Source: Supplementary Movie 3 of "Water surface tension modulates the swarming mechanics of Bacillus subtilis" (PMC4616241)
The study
The authors grow B. subtilis colonies on soft LB agar plates and test how water in the colony, its surface tension, the biosurfactant surfactin, flagella and cell density relate to swarming. They compare two wild-type strains, F29-3 and 3610, and mutants of them.

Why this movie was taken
It belongs to a test of adding surfactin from outside. The strain filmed is F29-3. In the experiment described in the text, a paper disc carrying surfactin (100 µl, 0.025%) was placed 1.5 cm from the centre of a colony grown for 6 h on 8.5 ml LB with 0.4% agar, so that surfactin was more concentrated on the side facing the disc. The movie shows bacteria in the presence of surfactin; the text links it to the side facing the disc. Single panel, phase contrast, 400× magnification, no fluorescent marker described. The exact time of filming after surfactin was added, the frame interval and the playback speed are not stated; there is no printed clock or scale bar.

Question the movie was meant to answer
How are the individual bacteria arranged, and do they move and how, when surfactin is present?

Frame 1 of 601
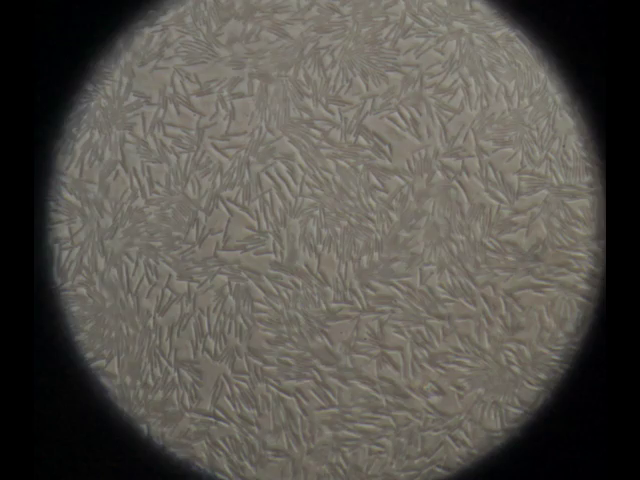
These B. subtilis F29-3 cells form a crowded, mostly single-layered population on soft agar, close enough to touch yet still separated by open patches. Each cell is a stiff rod, seen without label by its phase contrast. In swarming B. subtilis, many flagella on each rod push against a thin film of water drawn from the agar, and crowded rods collide, line up and travel as rafts. Surfactin, a secreted lipopeptide, lowers the surface tension that otherwise pins this film, letting it spread and wet the agar ahead of the cells. Here surfactin was supplied from a disc, so the experiment asks how cells on the exposed side arrange themselves and whether they move.

At this moment the rods lie side by side in small rafts of a few to a dozen or more cells, each raft pointing its own way, with fans and sharp angles where neighbours meet. Alignment is therefore local, with no shared heading across the field, as expected from rods packing by contact. The cell-free gaps leave room to move, probably within a continuous liquid film. Some groups look smeared, which could mean swimming during the exposure, but poor focus or compression would look the same; one frame cannot show motility.

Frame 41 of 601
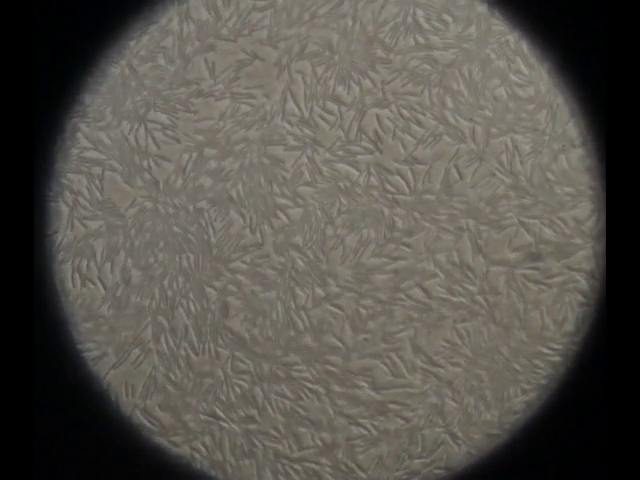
The population is now clearly moving: rods swap neighbours, and rafts break up and re-form. On the side that changed most, a crowded group pushed into an angular cell-free gap and had filled it about halfway through the interval. Another gap then opened close by and is already narrowing. Dense patches gather and shift, while rafts a few cell lengths away hold their pattern for longer. A drifting stage would carry everything together, so the cells are moving relative to one another.

Flagella probably drive this, with rods pushing through a shared liquid film and steering each other by contact. Currents in that film could also carry groups along, and the frames cannot yet separate the two. The smeared patches lie where the arrangement is being replaced, which favours motion over poor focus, though overlapping rods may add to it. Alignment remains local, with no common heading toward or away from any side. This fits crowded, mobile cells rather than a directed advance.

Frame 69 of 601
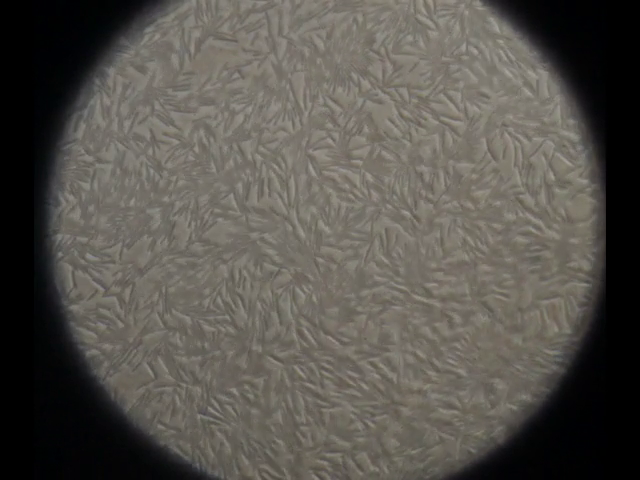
The rods keep exchanging neighbours, and each raft lasts only briefly. One small set of parallel rods holds together for roughly the first half of the interval, then breaks up as neighbouring cells move in. A new parallel set assembles a few cell lengths away and is still recognisable at the end. A broad, crowded stream of aligned rods has also loosened into smaller groups at mixed angles with gaps between them, while one cell-free patch stays open as the cells around its rim change.

Nearby groups therefore persist or dissolve on different schedules, which argues against one uniform current carrying everyone. Flagellar thrust with contact alignment probably builds each raft, and collisions from crossing groups break it. Local flows stirred by the cells themselves could contribute, as described in other dense swarms. The population still shows no net heading, so it is mixing rather than advancing. Without cells lacking added surfactin for comparison, this movement cannot be credited to the surfactin.

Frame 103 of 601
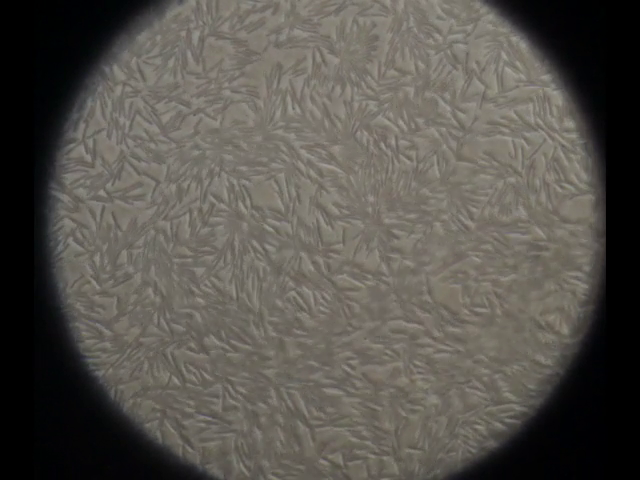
The rods keep re-sorting into short-lived rafts, and several groups now sit as asters, with cells fanning outward around a shared dense centre. One lies near mid-field, where rods were mostly at mixed angles at the start. Groups arriving from different directions have probably jammed end to end there, since stiff rods cannot all align with every neighbour. Cells tipped or stacked at the centre could look similar.

In the busiest area, one parallel raft assembles early and holds for much of the interval before losing its order. Beside it, a smeared band persists, then gives way to distinguishable rods lying roughly along it, while a cell-free patch opens nearby and remains open. Smearing is now strong on another side of the crowd. Its relocation argues against a fixed focus fault and probably marks fast or overlapping cells, though shifting film thickness could contribute. Rafts, asters and gaps coexist without a common heading, so local crowding still appears to set direction.

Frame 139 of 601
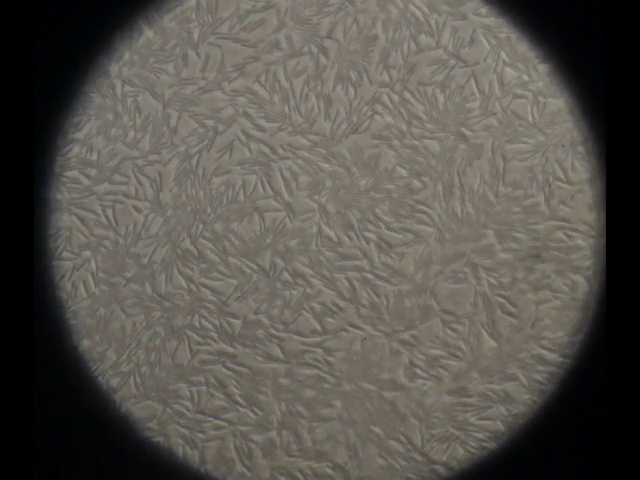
The rods dissolve the mid-field asters, which favours temporary jams over groups glued together by matrix. In one, the fan weakens early, becomes a loose parallel raft by mid-interval, then scatters. Rods probably escape when neighbours move off and free space opens. Swarming E. coli can also back out of jams by reversing (PMC7326100), but no reversal can be followed here. Crowding soon returns to the same neighbourhood: over about the final third short, poorly resolved rods pack together there, and by the end others splay from the margin of this patch. Arriving rafts probably rebuilt the jam, though tipped or stacked cells would look similar.

In the formerly smeared area, rods become distinguishable, and several line up end to end in a wavy row that lasts for about the final third. They could be abutting cells or an unseparated chain. The cell-free pocket beside this row stays open throughout while the rods around it change. Rafts still point in mixed directions: the crowd remains fluid, with local order repeatedly made and lost.

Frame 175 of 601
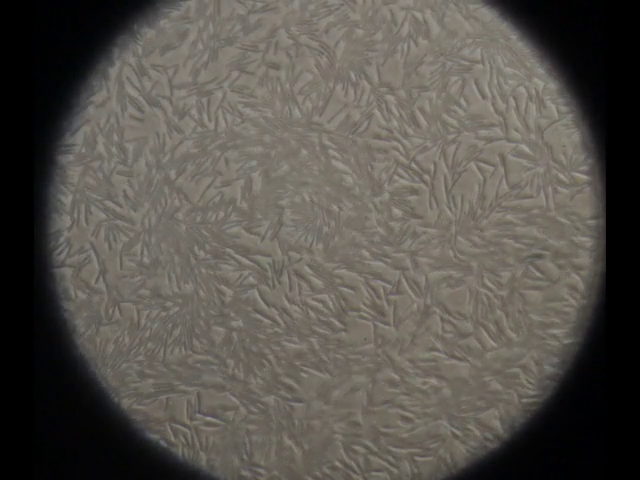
The rods turn the mid-field crowd into a clear pair of asters, then into an arch. Early in the interval cells radiate from two neighbouring dense centres, which stay sharp until about two-thirds of the way through. By the end crowded rods curve in a broad arch around one small remaining fan. Converging rafts probably jammed there, and later groups bent as they slid past; swirls are known from other dense swarms, but no full circulation is visible here.

The wavy row breaks up, which favours abutting cells over one unseparated chain. It is still recognisable early on, then shortens, and by mid-interval separate rods at mixed angles occupy its place. A chain could also have bent or been carried off, since no single cell can be followed throughout. The cell-free pocket close by remains open, so traffic skirts some spaces while filling others.

To one side, a dense patch has thinned into separated rods with wider gaps, beside a newer aster that persists through the later part. Crowding is thus being redistributed locally, still without a common heading.

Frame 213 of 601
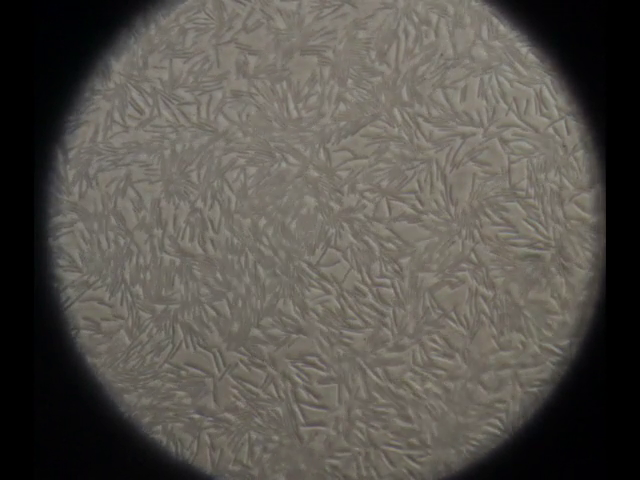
The rods have built a wider patch of shared alignment out of a region that began as crossing rafts. On the side that changed most, a dense fan with cells trailing away from it loses its order early. By mid-interval a sharper aster stands nearby, its rods radiating from a crowded centre. It weakens to a partial fan and is gone by the end. Meanwhile, over roughly the final third, the cells beside it come to lie along nearly the same axis in a loose band many cells wide, though angled rods and small gaps remain within it.

Repeated collisions probably turned these rods parallel, and local flow could also have rotated them together. A shared axis is not a shared heading, since neighbours may be travelling in opposite directions.

The mid-field arch has dissolved without becoming a vortex, leaving a crowded, poorly resolved patch. Elsewhere fans and rafts still point in mixed directions, so the larger alignment remains regional.

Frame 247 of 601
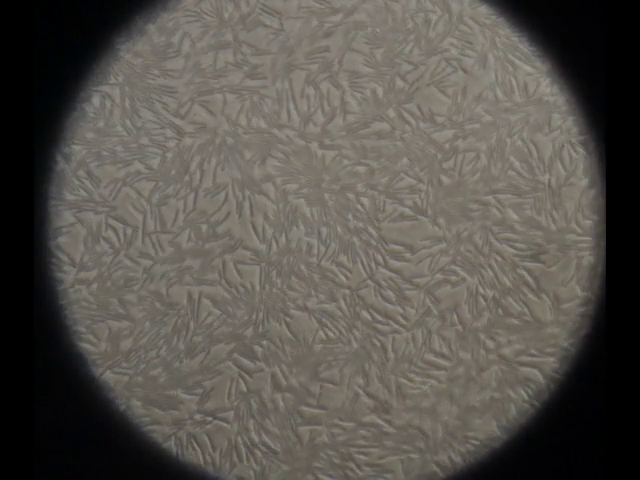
The rods lose their wide aligned band early, so this regional order was as temporary as the smaller rafts. About a third of the way through, crossing groups and fans occupy its place. The area then loosens into separate rods with open gaps, probably because converging and departing groups carried cells out of it.

Some of these sparse rods barely move. Two that meet almost at a right angle border a gap for roughly the last two-thirds of the interval, and a nearby parallel pair holds for about the last half, while crowded cells around them keep rearranging. On the opposite flank, the pocket open since about frame 85 keeps nearly the same rim of rods throughout. A current sweeping the whole area should have displaced them all. They may be stalled where the liquid film is thin; in swarms of B. subtilis 3610, isolated cells stop where liquid is locally depleted, with flagella splayed, and move again once liquid covers them (PMC11623706).

At mid-field, the poorly resolved crowd now shows a broad aster with rods trailing from one side. The population still has no common heading.

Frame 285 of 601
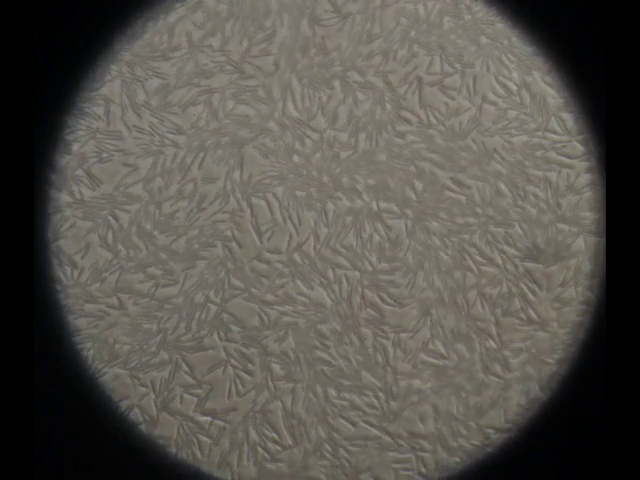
The rods keep closing gaps and replacing rafts, so the mixing continues without settling into a larger pattern. In the busiest area, a cell-free patch beside curved, crowded rods stays open at first, shrinks through the first half and is unrecognisable by about two-thirds of the way through. The pocket just below it, open since about frame 85 and lately rimmed by rods that had kept their places, is overrun over the first half as crowded cells cross it. Even the most durable space seen so far is therefore temporary, and its stalled border cells were probably set moving again by arrivals or simply covered by them. A short stack of parallel rods lasts for roughly the first third before mixed angles replace it.

One side of this area, however, stays smeared throughout, so not all smearing tracks passing cells; a thicker film, stacked rods or local defocus could explain that part. The mid-field crowd also persists although its fan changes shape, showing that dense patches can outlast the arrangement of rods within them. No common heading has emerged.

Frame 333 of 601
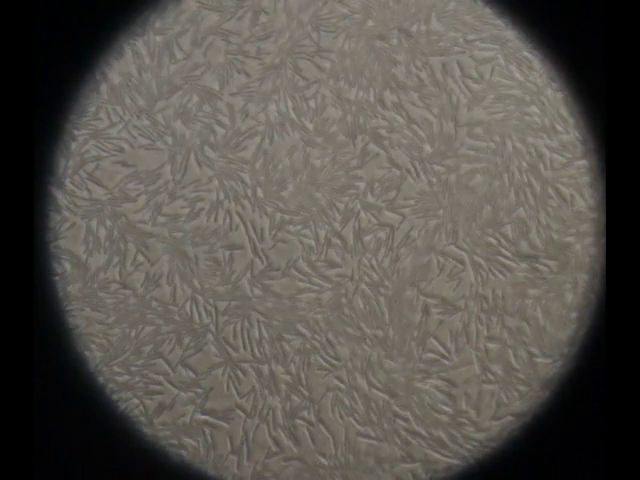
The rods keep assembling and breaking up local groups, but some arrangements outlast the traffic around them. Near the lower middle of the crowd, a small fan bordering a gap stays recognisable throughout the interval. Its outline changes at first, but over roughly the last quarter several of its rods keep the same positions and angles while nearby rafts are replaced. Those cells have therefore stalled, rather than being exchanged for arrivals at similar angles. They may be held by one another or sit where the liquid is too thin to swim. A few parallel rods across from the fan persist for roughly the second half.

Between and above these groups, an aster takes shape in the second half and is sharpest shortly before the end. A smeared, crowded band then occupies its place, while a gap opens beside it. An arriving group probably broke the jam and drew cells away, though stacking could also blur the band. Earlier asters likewise dissolved, so the surviving fan shows that stability depends on local surroundings. The crowd as a whole remains mobile, with no common heading.

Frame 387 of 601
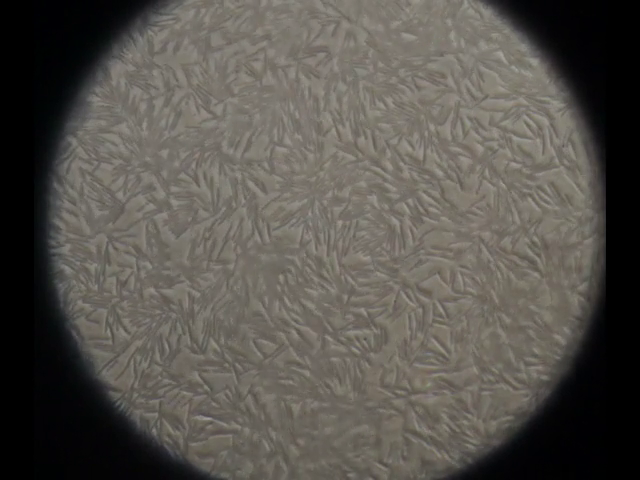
The rods carry a crowded, poorly resolved patch across part of the population. It appears early on, well to one side of the aster in the lower crowd, and reaches that aster's neighbourhood by about mid-interval. It then seems to bend toward mid-field, where it lies at the end. The aster has lost its fan by the time the crowd arrives, and distinguishable rods with angular gaps are left where the patch had passed.

Such a step-by-step shift fits a moving dense group better than a fixed focus fault. It may be a raft travelling as a unit, or a wave of crowding that cells join and leave; a local change in film thickness could also blur the cells.

The small fan bordering a gap, close to where the patch appeared, keeps the same rods at nearly the same positions and angles through the interval. These cells are stalled while a dense group passes a few cell lengths away, so the traffic is not a current that carries everything with it. The patch's curved path gives the population no common heading.

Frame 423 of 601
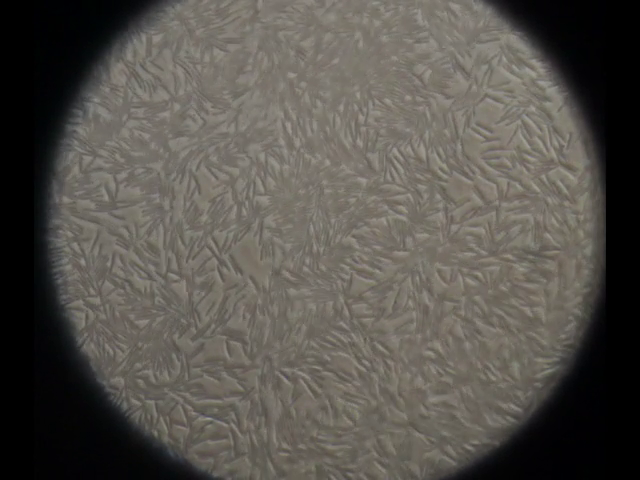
The rods disperse the dense patch that had reached mid-field, so this crowding was also transient. It thins over roughly the first half of the interval, giving way to separate rods at mixed angles, and a cell-free gap lies near its former place at the end. Its cells probably slid out into neighbouring space, but their destination cannot be traced; a denser patch near the upper edge need not contain the same cells.

The stalled fan in the lower crowd finally gives way. Its rods hold their places for about the first third, then lose the pattern by mid-interval as crowded cells close in from one side and fill the gap. Slow cells at such margins probably start moving again when neighbours bring liquid or push them, although some could simply have been covered.

A narrow band of parallel rods becomes clear late in the lower crowd, with others splaying from its side. This could be a raft pushing through or cells turned by local flow. At mid-field, rods also radiate from a broad crowd, so local jams and mixing still coexist without a common heading.

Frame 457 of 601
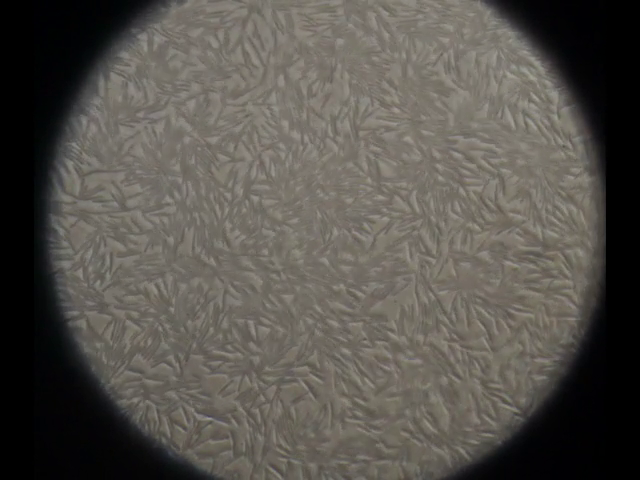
The rods are redistributing crowding, filling sparse areas while opening space elsewhere. Toward the upper edge on one flank, well-separated cells bordering angular gaps keep their pattern for about the first half of the interval. A smeared, crowded group then occupies their place, leaving dense, partly aligned rods. A mid-field gap closes on a similar schedule. Arriving rafts probably push into the open film and sweep up slow cells, although those cells could instead have been covered or displaced.

In the lower crowd, the narrow parallel band is gone by the end. An angular gap rimmed by bent rows of rods stands out around mid-interval, then disappears as crowded cells replace it; another opens nearby only at the end. A short stack of parallel rods beside these changes remains recognisable through roughly the final third, so the turnover is still uneven over a few cell lengths. Near the lower edge, a pocket and the steep rods around it stay in place throughout, with only small changes in their angles. Many gaps are thus passing spaces between moving groups, while a few are held open by cells that hardly move. No common heading has appeared.

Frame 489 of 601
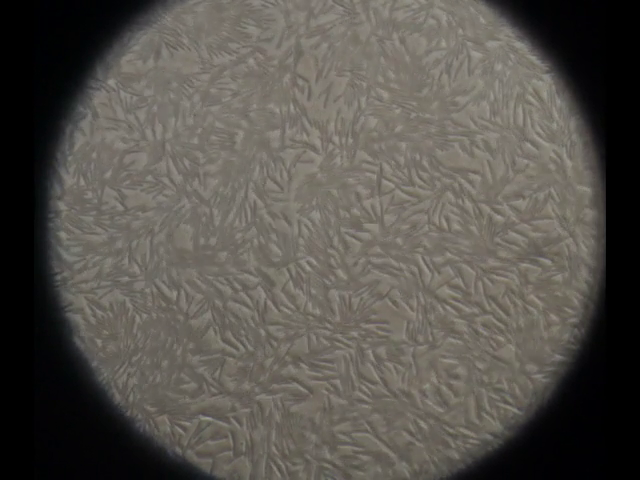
The rods turn a region of mixed angles into a stream of roughly parallel cells, then lose most of it again. On the flank that changed most, a long row of rods bordering a gap persists early, then crowded cells break it up. Steeply aligned rods gather beside it by about a third of the way through. This band later narrows, leaving a parallel raft closer to mid-field at the end, with a cell-free pocket behind it. Cells probably aligned by contact as they pushed through, though their direction of travel cannot be read.

Around mid-interval, rods also curve partly around the mid-field crowd, but fans and gaps replace them by the end. Flow or sliding rafts could produce this brief swirl; sustained rotation is not evident.

Near the lower edge, the angled rods around the long-lasting pocket keep the same positions throughout, so these cells are stalled. They lie beside a bright feature about two cell lengths long that has not moved for hundreds of frames, perhaps a flaw in the agar or a stuck chain of cells, which may shelter or pin them. There is still no common heading.

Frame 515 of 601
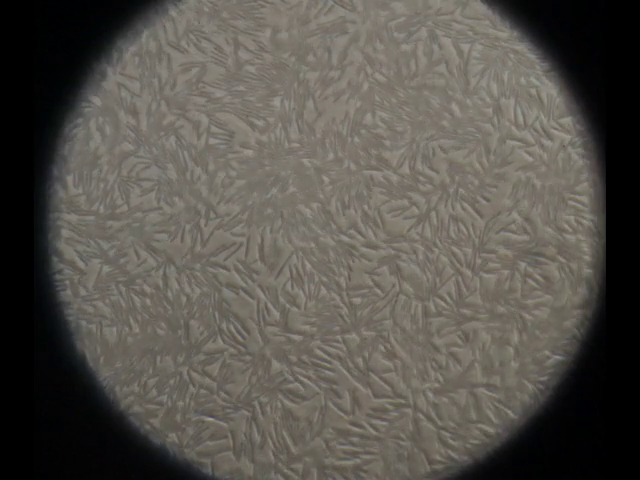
The rods break down another aster and spread its neighbourhood into mixed orientations. On the flank that changed most, cells fan out beside an open gap for about the first half of the interval. The fan then loosens, and by the end crowded, steeply angled rods occupy much of the gap. Nearby, a few rods frame a triangular space around mid-interval, but later arrivals replace that frame too. The cells probably slid into free liquid as others pushed in, which both released the jam and closed the space.

Across the field, a short stack of curved, parallel rods and steep rods beside a gap persist through roughly the second half. Local stalling or mutual support could hold them while traffic continues around them.

At mid-field, the poorly resolved crowd grows broader late, with rods splaying from its margin. Converging rafts could produce this, although stacking or a thicker film would also blur cells. Crowding still shifts locally, without a common heading.

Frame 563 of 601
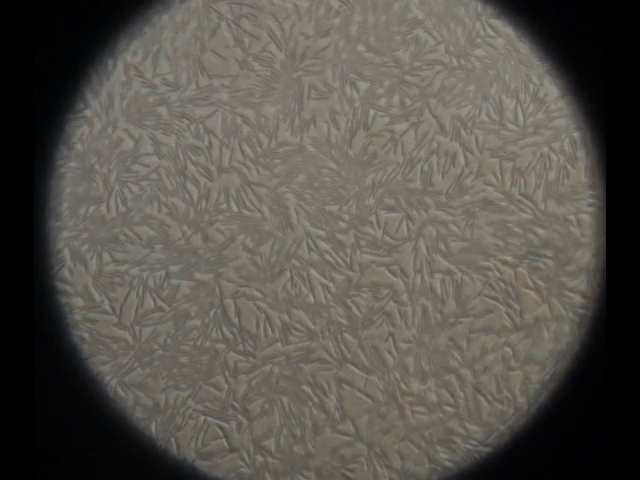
The rods pack a new dense band into what had been a patchwork of small groups and gaps. On the flank that changed most, a triangular space framed by a few rods is overrun early by roughly parallel cells. The crowd broadens through mid-interval and remains at the end, with rods curving along its upper margin. Converging rafts probably slowed and compressed there, though stacking or a thicker film could also blur the cells.

Just below, well-separated rods fan around angular gaps near mid-interval, then give way to curved, closer-set rods. Beside the band, a few rods frame a pocket through roughly the final third, so open liquid and jams still coexist within a few cell lengths.

A dark patch within the band is not a stalled raft: it has kept the same place since the first frame while rods at all angles passed over it, so it is probably a flaw in the agar or a speck in the light path. The mid-field crowd also remains, with different fans at its margin, and no common heading appears.

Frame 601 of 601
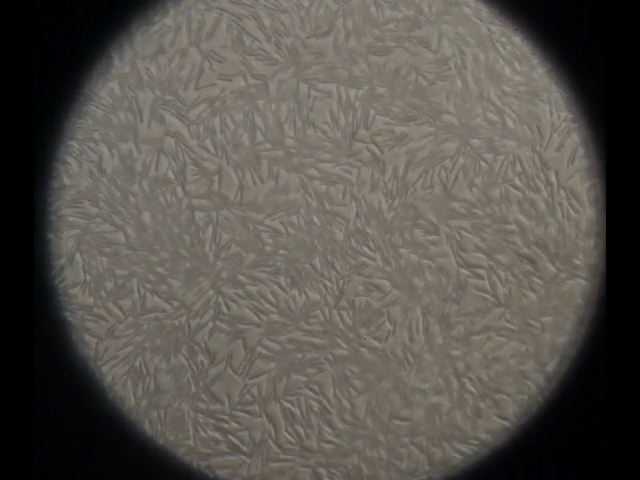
The rods keep redistributing crowding to the end of the movie. On the flank that changed most, a small aster forms early beside looser groups, then a broad, poorly resolved crowd takes its place by mid-interval. The crowd extends toward mid-field and ends as a dense, roughly aligned stream. Just below, a few rods framing angular gaps hold through the first half, then are overrun. Arriving rafts probably swept up or covered these slow cells, though stacking could also hide them.

On the opposite flank, the dense band has loosened into distinguishable, steeply angled rods, so it too was a temporary jam. The mid-field arch is gone, and a fresh aster sits in the upper crowd.

With surfactin present, the cells therefore form a crowded, mobile layer whose rafts, jams and gaps keep turning over without a common heading. Flagellar thrust in a shared liquid film probably drives this, but the movie alone cannot show how much depends on surfactin.

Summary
B. subtilis F29-3 rods move as a crowded, mostly single layer, probably pushed by flagella through a shared liquid film and aligned by contact. Surfactin is known to help such a film spread by lowering its surface tension. Times are frame numbers, because no frame interval is given. At frame 1 the rods lay in small rafts at mixed angles with cell-free gaps between them. By frame 41 they were exchanging neighbours and filling gaps. Asters, probably jams of colliding rafts, stood out by frame 103. Those at mid-field had dissolved by 139, but a crowd re-formed there, made a pair of asters between about 143 and 165, and recurred for most of the movie. A wider aligned band formed by 213 and was lost early before 247. Between 333 and 387 a dense patch shifted toward mid-field, then dispersed by 423. A dense band on one flank, present at 563, had loosened by 601, while a crowded stream formed on the opposite flank. A few places hardly changed: one pocket stayed open from about 85 to 260, and a small fan of rods stayed put from about 313 to 400 before crowded cells broke it up. Elsewhere local order was made and lost within tens of frames, without a common heading.

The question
The movie answers this partly. The arrangement is clear: frames 1, 139, 285, 457 and 601 all show closely packed rods in small rafts and fans, with gaps, and alignment reaching only about two cell lengths. Movement is also clear: most local patterns are no longer recognisable after about 20 frames, although the stage does not drift and some neighbouring rods stay still. How they move is less certain. Small groups move in all directions with no net heading. Collective, locally aligned swimming fits best, but fast rods cannot be followed reliably, speed cannot be given in real units, and flow may contribute. Without an untreated side or a surfactin-free control, the movie cannot show that surfactin caused this behaviour.

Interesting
1. Some rods stall beside busy traffic (the pocket rim at 181–253, the fan at 313–400, rods by the lower edge at about 445–485). I am fairly sure the same cells stay in place for these spans, but not why. They may sit in thin liquid, as isolated cells do in other B. subtilis swarms (PMC11623706), hold one another, or lack thrust. Sparse fluorescent labelling of cells and flagella, with film-thickness measurements, would test this.

2. Asters form and dissolve repeatedly (frames 69–139, 143–175, 489–515). They could be collision jams that limit mixing and release when space opens or cells reverse. I am confident they are temporary, but not of the release mechanism. Tracking labelled cells at different densities, with flagellar staining to detect reversals, would test it.

3. A dense patch shifts along a curved path (frames 333–387), then disperses by 423. It could be a travelling raft, a crowding wave that cells join and leave, or a change in film thickness. I am moderately sure the crowding moved. Mixing in a few fluorescent cells and adding tracer beads would separate cell transport, waves and flow.

